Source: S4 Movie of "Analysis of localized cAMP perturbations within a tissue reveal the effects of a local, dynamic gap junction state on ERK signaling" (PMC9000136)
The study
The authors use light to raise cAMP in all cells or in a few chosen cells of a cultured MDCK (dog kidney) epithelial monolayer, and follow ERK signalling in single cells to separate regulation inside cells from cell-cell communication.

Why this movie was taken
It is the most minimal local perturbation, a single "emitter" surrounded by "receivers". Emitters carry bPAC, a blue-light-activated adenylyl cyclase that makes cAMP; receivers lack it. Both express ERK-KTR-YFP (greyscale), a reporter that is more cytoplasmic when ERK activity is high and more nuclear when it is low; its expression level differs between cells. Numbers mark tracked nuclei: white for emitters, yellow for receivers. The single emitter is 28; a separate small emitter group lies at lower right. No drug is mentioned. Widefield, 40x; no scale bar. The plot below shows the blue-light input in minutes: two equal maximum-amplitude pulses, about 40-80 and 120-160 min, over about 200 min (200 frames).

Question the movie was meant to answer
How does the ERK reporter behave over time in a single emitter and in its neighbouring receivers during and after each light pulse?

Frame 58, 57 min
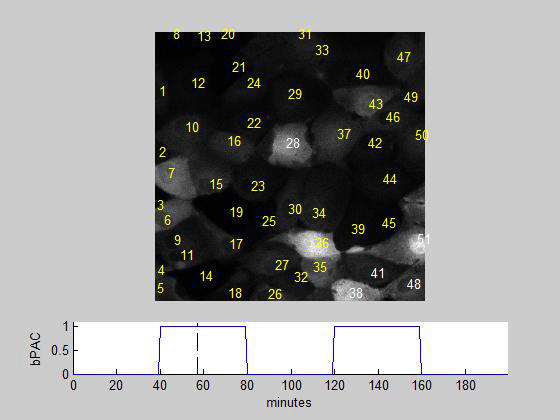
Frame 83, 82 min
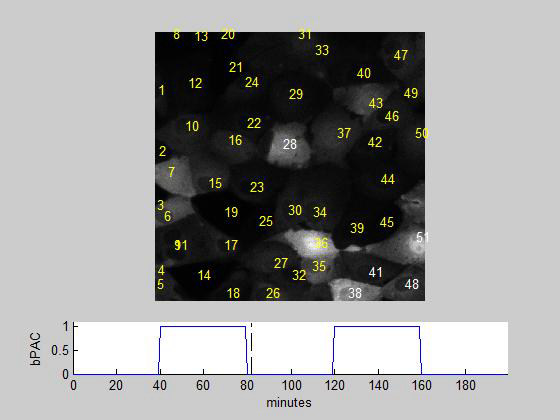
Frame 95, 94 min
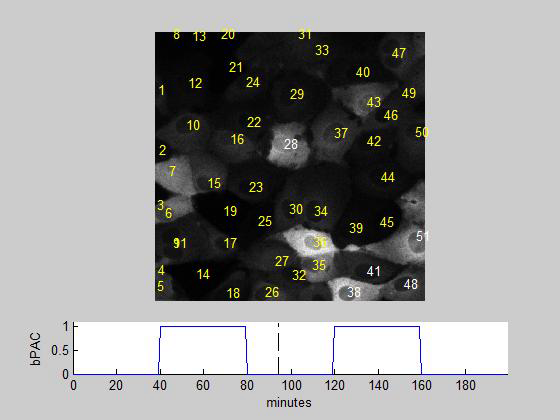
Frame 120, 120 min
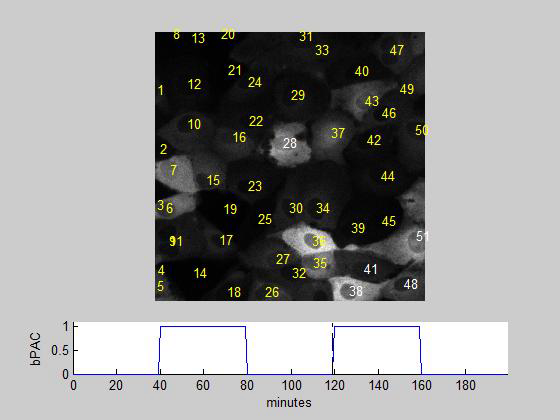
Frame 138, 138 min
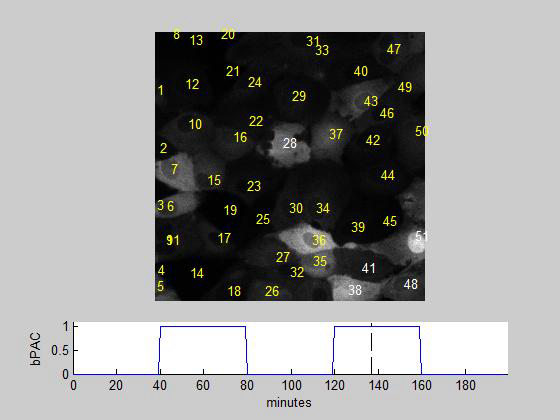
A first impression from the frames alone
Receiver inhibition contracts from widespread in pulse one to local in pulse two while emitters keep responding. Frames: receiver 43, well away from 28, loses its dark nucleus some minutes after the first light-on and regains it after light-off, but largely keeps a dark nucleus in the second pulse. Receiver 36 is also weaker the second time, while 22 and 29 follow both pulses and emitters 28, 38 and 51 still switch off. Inference: the range of the relay may shrink with repetition, through induced phosphodiesterase, junction closure or receiver desensitisation. Alternatively, the distant first-pulse fall was partly the decay of the sheet-wide baseline rise.

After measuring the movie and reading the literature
Second cAMP pulse: weaker neighbours, shrinking reach unproven
In one field of kidney cells, 14 of 19 cells next to or near light-driven cAMP-making cells showed a smaller drop-off signal after the second light pulse than after the first, but the data cannot tell whether the signal's reach shrank or whether all responses weakened and the faint distant ones fell below detection.

The tests this claim needs are mostly missing: one field, no bPAC-free movie, no inhibitor, and the only comparable movie (S3) stops before the second light-off. The distance evidence is mixed, so whether the relay's reach shrinks cannot be told.

Emitters make cAMP on light and pass it through gap junctions to receivers, where ERK falls and the reporter enters the nucleus. The first reader saw receivers 36 and 43 respond well once and poorly the second time. Both losses are there. At light-off, cell 36's step falls from 0.55 to 0.14 and cell 43's from 0.17 to nothing, while emitters 28 and 38 respond as well or better; edge emitter 51 reads lower but is unreliable. Cell 36 is not silent in pulse two: it rises promptly and then fades. It lies about 44 um from a visible emitter.

Across the field the off-step is smaller in 14 of 19 receivers (p=0.0014), larger in 4 and tied in 1. The on-step is smaller in 10 and larger in 8 (p=0.23). The off-step loss is not related to distance (rho 0.06) and occurs in 8 of 10 near and 6 of 9 far cells. Against my reading, the on-step decays more steeply with distance in pulse two (rho -0.30, then -0.67), and only 2 of 7 far responders but 9 of 10 near ones keep an off-step of 0.1. That threshold equals the noise in dim cells, so a uniform weakening would look the same. In S3 neither loss nor distance effect is significant, though far medians fall (0.09 to 0.05) and near ones do not. In two other published fields receivers are as strong or stronger in pulse two.

Cell 43 may have a local cause. Cell 37, between it and emitter 28, fills its nucleus at frames 101-108; the authors mark envelope breakdown and argue that it stops receiving cAMP. That this starved 43 is inference from one event; 43 also borders responding cell 29. Drift contributes in cells such as 7 and 47, and emitter 28's own second-pulse overshoot might shape its neighbours. Blue light alone does nothing (S1G). Emitters outside the frame may feed edge cells.

The paper plots adjacent receivers, with a slightly weaker second average, but not 36 or 43 or range against pulse. Signal-induced junction closure (PMC12704752) and cAMP desensitisation (PMC7328663) are known elsewhere. Several supplements stayed unopened. What remains is a suggestive single-field weakening of receivers, cause untested.

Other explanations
1. True range contraction (phosphodiesterase, junction closure, desensitisation): about 20%. For: 2 of 7 far versus 9 of 10 near responders retained, steeper on-step decay, same direction in S3 near/far medians. Against: off-step loss unrelated to distance (rho 0.06), off-step decay with distance nearly unchanged, S3 correlation nil. Mechanism untested.
2. Slow baseline movement as the main cause: about 15%. For: pre-pulse-1 drift +0.05; 7 and 47 drift out of phase with the light; a falling baseline at 80-95 min could enlarge the first off-step; I did not measure drift-only steps at that time. Against: 36's changes are large and light-locked; S1G shows a flat response with only a slow rise of about 0.05.
3. Receivers follow the emitter's own second-pulse overshoot: about 10%. For: 28's within-pulse change goes from -0.01 to -0.20. Against: 38 fades equally in both pulses (-0.10), yet 36 on that side fades; 28's off-step does not fall.
4. Unseen emitters outside the frame or other local events: about 5% as sole cause. The authors warn about edge cells; this weakens every distance test, mine included.
5. Measurement artefact: excluded for 36 and 43 by eye, not excluded for dim far cells.

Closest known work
PMC9000136 (source, opened): same movie; distance decay, dynamic gap junctions across pulses, mitotic cell 37. Left as new: the per-cell comparison of pulses in 19 receivers of one field, and the possible link between 37's mitosis and 43's loss.
PMC12704752 (opened, passages): in ovarian follicles cAMP spreads through gap junctions and Cx43 permeability falls within about 1 h of LH; same idea of closure limiting spread; differs in tissue and trigger, and repeated pulses were not what the passages describe.
PMC7328663 (opened, passages): 24 h PGE2 induces phosphodiesterases and weakens later cAMP responses; differs in time scale, and forskolin or isoproterenol did not cause it.
PMC2823718 (not opened, search result only): cAMP increases gap-junction transfer in thymic epithelium, opposite in sign.

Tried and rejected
Contrast-only nuclear masks failed for several cells, including emitter 28 in pulse 2, and were replaced by label-anchored masks. A first montage was mis-positioned. An interpolated baseline gave a late-phase loss (p=0.0007) and no early change (p=0.63); repeated with local steps. My earlier statement that contraction was contradicted was too strong: absolute losses do not grow with distance, but proportional losses do. Global fading and saturation rejected. S5 does not test distance. Five searches found no prior report of receiver range shrinking with repeated pulses, which is a limited search.

